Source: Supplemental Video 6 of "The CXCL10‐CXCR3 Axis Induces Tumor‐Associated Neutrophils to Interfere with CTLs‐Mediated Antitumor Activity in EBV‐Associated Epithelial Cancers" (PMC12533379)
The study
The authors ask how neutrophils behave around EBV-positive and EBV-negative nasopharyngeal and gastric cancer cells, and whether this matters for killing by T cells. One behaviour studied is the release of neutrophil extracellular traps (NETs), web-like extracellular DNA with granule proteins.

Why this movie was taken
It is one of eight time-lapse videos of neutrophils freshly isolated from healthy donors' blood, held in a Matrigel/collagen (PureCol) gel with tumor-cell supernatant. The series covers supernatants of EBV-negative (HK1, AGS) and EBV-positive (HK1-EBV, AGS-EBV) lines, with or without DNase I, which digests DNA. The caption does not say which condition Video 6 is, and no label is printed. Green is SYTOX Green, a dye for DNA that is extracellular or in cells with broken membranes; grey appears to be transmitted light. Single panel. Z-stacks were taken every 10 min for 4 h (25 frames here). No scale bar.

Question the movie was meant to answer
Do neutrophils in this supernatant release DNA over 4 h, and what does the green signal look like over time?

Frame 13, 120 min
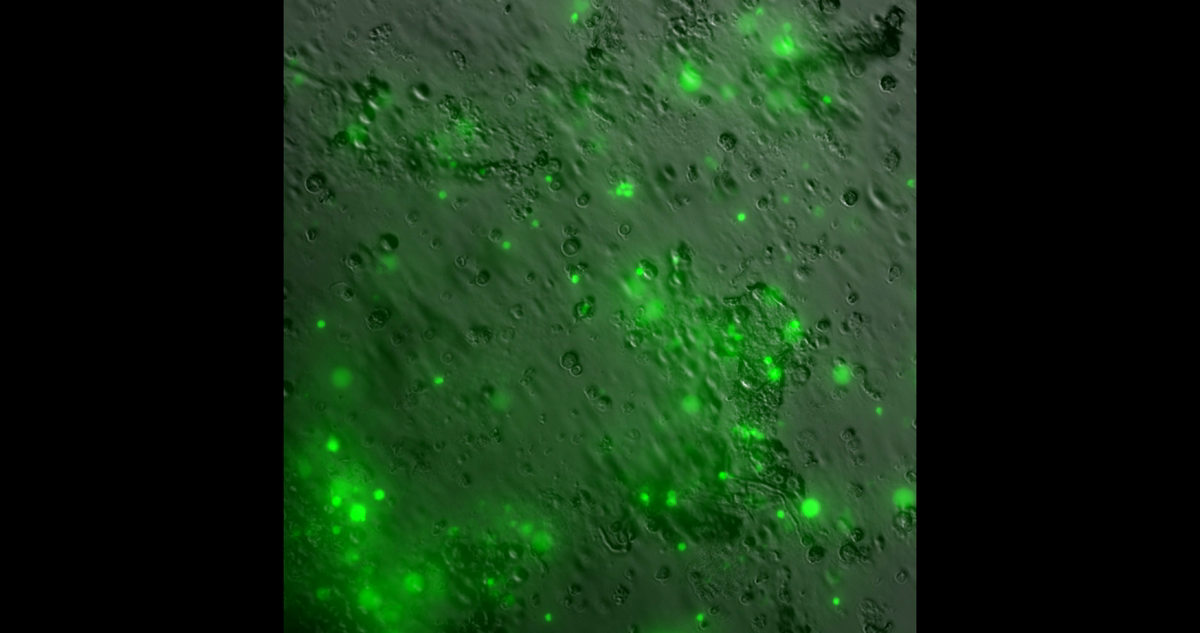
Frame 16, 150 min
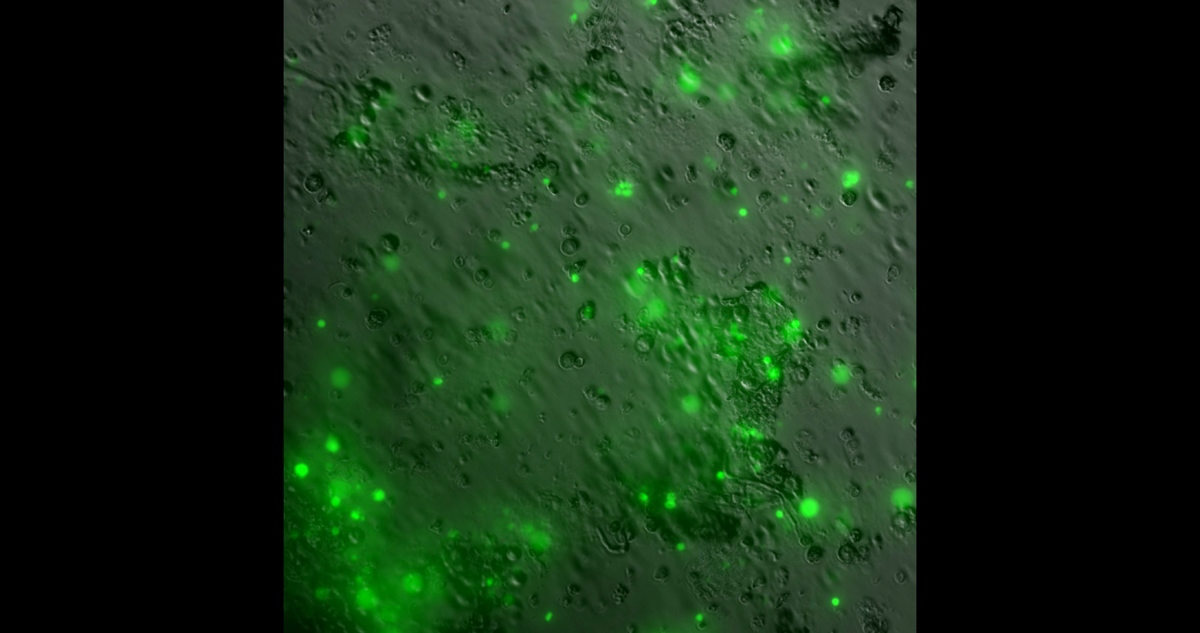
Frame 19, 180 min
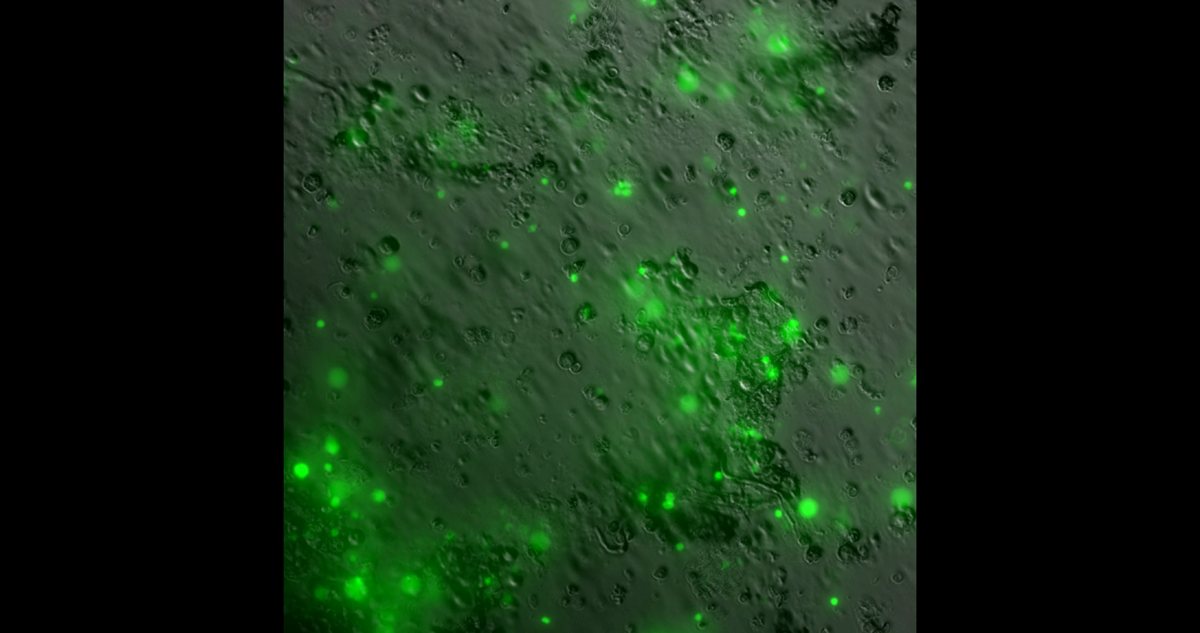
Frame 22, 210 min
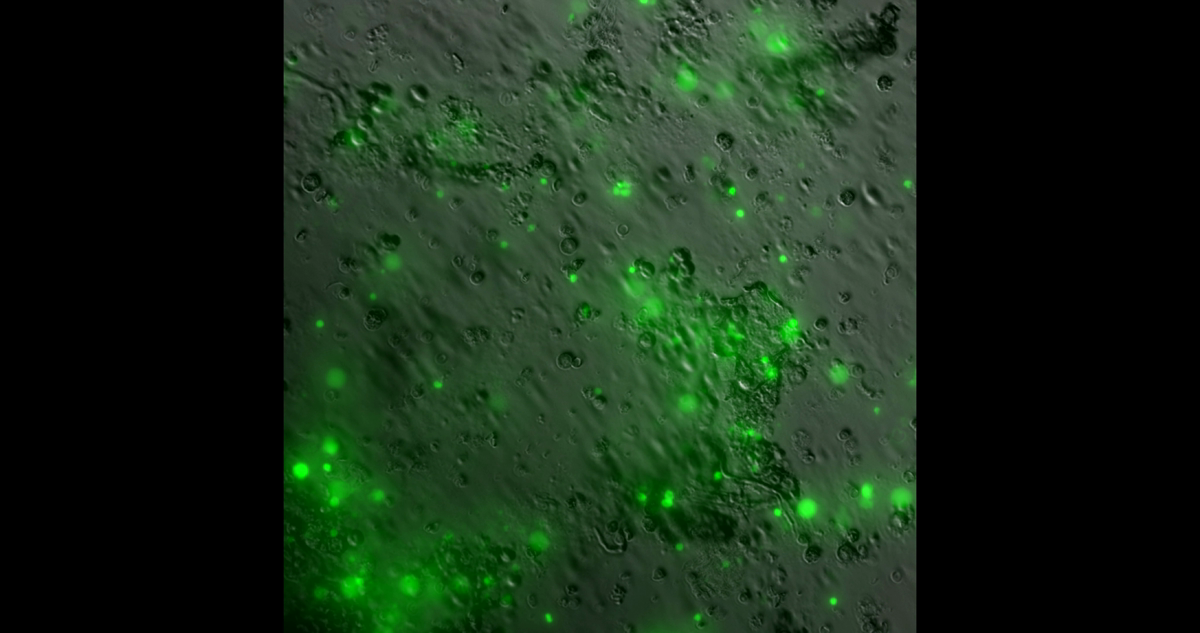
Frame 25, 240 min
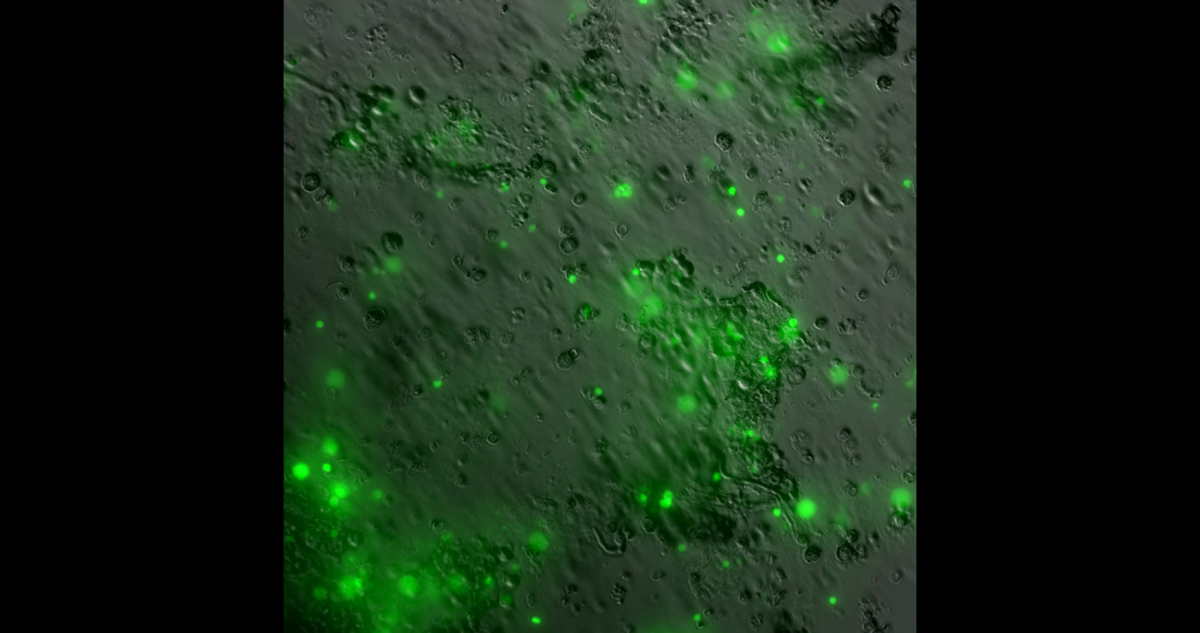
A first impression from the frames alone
Exposed DNA has two fates: several abrupt signals vanish within tens of minutes while equally bright neighbours last. The 110 min burst cell, the lobed cell from 140 min, the 210 min cell and the 220 min cloud all lose most of their signal within about 20-40 min. The far-left disc from 140 min and the disc beside the strands persist for the rest of the movie. Selective loss under shared illumination argues for a difference in chromatin state or enclosure. Established knowledge: open DNA is more accessible to nucleases than compact chromatin. Persistence after exposure might therefore separate NET-like death from condensed-nucleus death even when no web is resolved. That use is my inference.

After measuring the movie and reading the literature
Many newly exposed neutrophil DNA signals fade quickly
In gels of human neutrophils, 95 of 166 newly lit DNA signals in six movies lost more than half their brightness within 40 minutes while 37 of 166 kept at least 80%, and in three movies the larger signals tended to fade more; the cause was not tested.

The cause of the fading was not tested: there is no nuclease inhibitor, no readable DNase label, no 3D data and no NET or apoptosis marker. What can be counted is the fading itself.

Neutrophils that rupture in this gel become bright with SYTOX Green within one or two frames, and then differ. In Video 6 a lobed cell lit at 140 min fell to 12% of its peak in 40 min while the unstained cell touching it stayed in focus. A cell lit at 210 min fell to 28% in 30 min between two discs that looked unchanged. A far-left disc kept its signal to the end. Two of the first reader's examples need correction: the 110 min cell takes about an hour, and the 220 min cloud is saturated and shows only partial loss.

Across six movies, 95 of 166 new signals fell below half by 40 min, 37 kept at least 80%, and 34 lay between. Fast fading appeared in Videos 2, 5, 6, 7 and 8, and in none of four events in Video 4. Both fates appeared in Videos 5, 6, 7 and 8; Video 2 had no lasting new signal. In Video 6 steady older blobs fell below half in only 1.1% of 186 intervals, which rules out a global loss of light. These controls are survivors, though, and over the whole 4 h a quarter of the starting blobs fell to 38% or less. Persistence is therefore relative.

Larger lit area went with more loss in Videos 5, 7 and 8 (rho -0.38 to -0.47, p at most 0.006), but not significantly in Videos 2, 4 or 6, and one stricter test in Video 7 failed. Area also depends on focus, and a large disc in Video 8 persists. Brightness went with lasting in Video 5 only. Median rings around fading cells did not gain signal, so the DNA did not simply accumulate nearby.

My best inference is digestion or dispersal of open chromatin, with compact nuclei resisting. The supernatant contained 10% FBS, and serum nucleases degrade NETs and necrotic chromatin (PMC4535789). Against this, PMC5458474 found that serum DNase did not explain missing NETs in its cultures. Depth loss and dye redistribution remain open. Two discrete fates, and their use to separate NET-like from other death, are not established: the pooled histogram has no gap.

Fig. 3 shows only 4 h end-points, and the searched text gives no single-cell lifetimes. The Fig. S3 image, which shows these videos, could not be opened. What is new is a count of a known kind of behaviour, not a new mechanism.

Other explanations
1. Diffusion or dispersal without cutting, including out of the imaged depth: about 20%, counted within the 65%. No widening ring was seen, but loss in depth is not measurable.
2. Scarce dye (5 nM SYTOX) moving from open to newly exposed DNA: about 10%. Flanking discs do not dim in step; dye was not measured.
3. Focus or movement in depth: about 10%. Adjacent transmitted-light cells stay sharp in two cases; the rest were not checked individually.
4. Bleaching or lamp change: about 1% as the whole cause, because steady blobs hold a median 0.94-1.00 over 40 min in five movies. Faster bleaching of open chromatin specifically is not excluded.
5. Saturation: can hide slow loss and exaggerate persistence; cannot create disappearance.
6. One continuous range of decay rates rather than two fates: at least as likely as two classes.
7. Remaining about 14%: mixtures, neighbour overlap in crowded movies, or unknown.

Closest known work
Nearest, opened in passages: PMC4535789. Serum nucleases degrade NETs and primary and secondary necrotic chromatin, with no added serum-driven loss in apoptotic cells. Same: chromatin source affects nuclease-driven loss. Differs: bulk assays, cells of the Jurkat line for necrosis, no single-cell lifetime after rupture.
PMC4389265 (opened, passages): SYTOX-positive extracellular DNA disappears in mouse liver when DNase is infused; added enzyme, no compact-nucleus comparison.
PMC5458474 (opened, passages): no NET-like structures in 2% FBS; EDTA test speaks against serum DNase as the reason there.
PMC5095114 and PMC5423591 (opened by keyword): no passage on fading found. PMC5529471 and PMC10285529 (opened by keyword): no relevant passage returned. PMC9959986: opening of abstract only; time-lapse degradation of artificial chromatin meshes and NETs.
Left as new: per-event counts of fading and lasting SYTOX signals in unlabelled tumour-supernatant gels, and a moderate area-to-loss link in three movies.

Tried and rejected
Global bleaching or dimming. Lateral drift (8 px, corrected). Nearby spread with conserved signal (rings do not gain). Brightness as a general driver (no relation in Videos 6, 7, 8, 2; positive in Video 5). Clean two-class split (not established). Assigning DNase conditions from haze decline (haze falls in 2, 4, 6, 8 and little in 7; not used). First event list admitted wobbling old blobs and was replaced. Different event thresholds change counts (a check gave 5 events in Video 6, a check gave 11 with follow-up). Crowded Video 7 can mix neighbours.

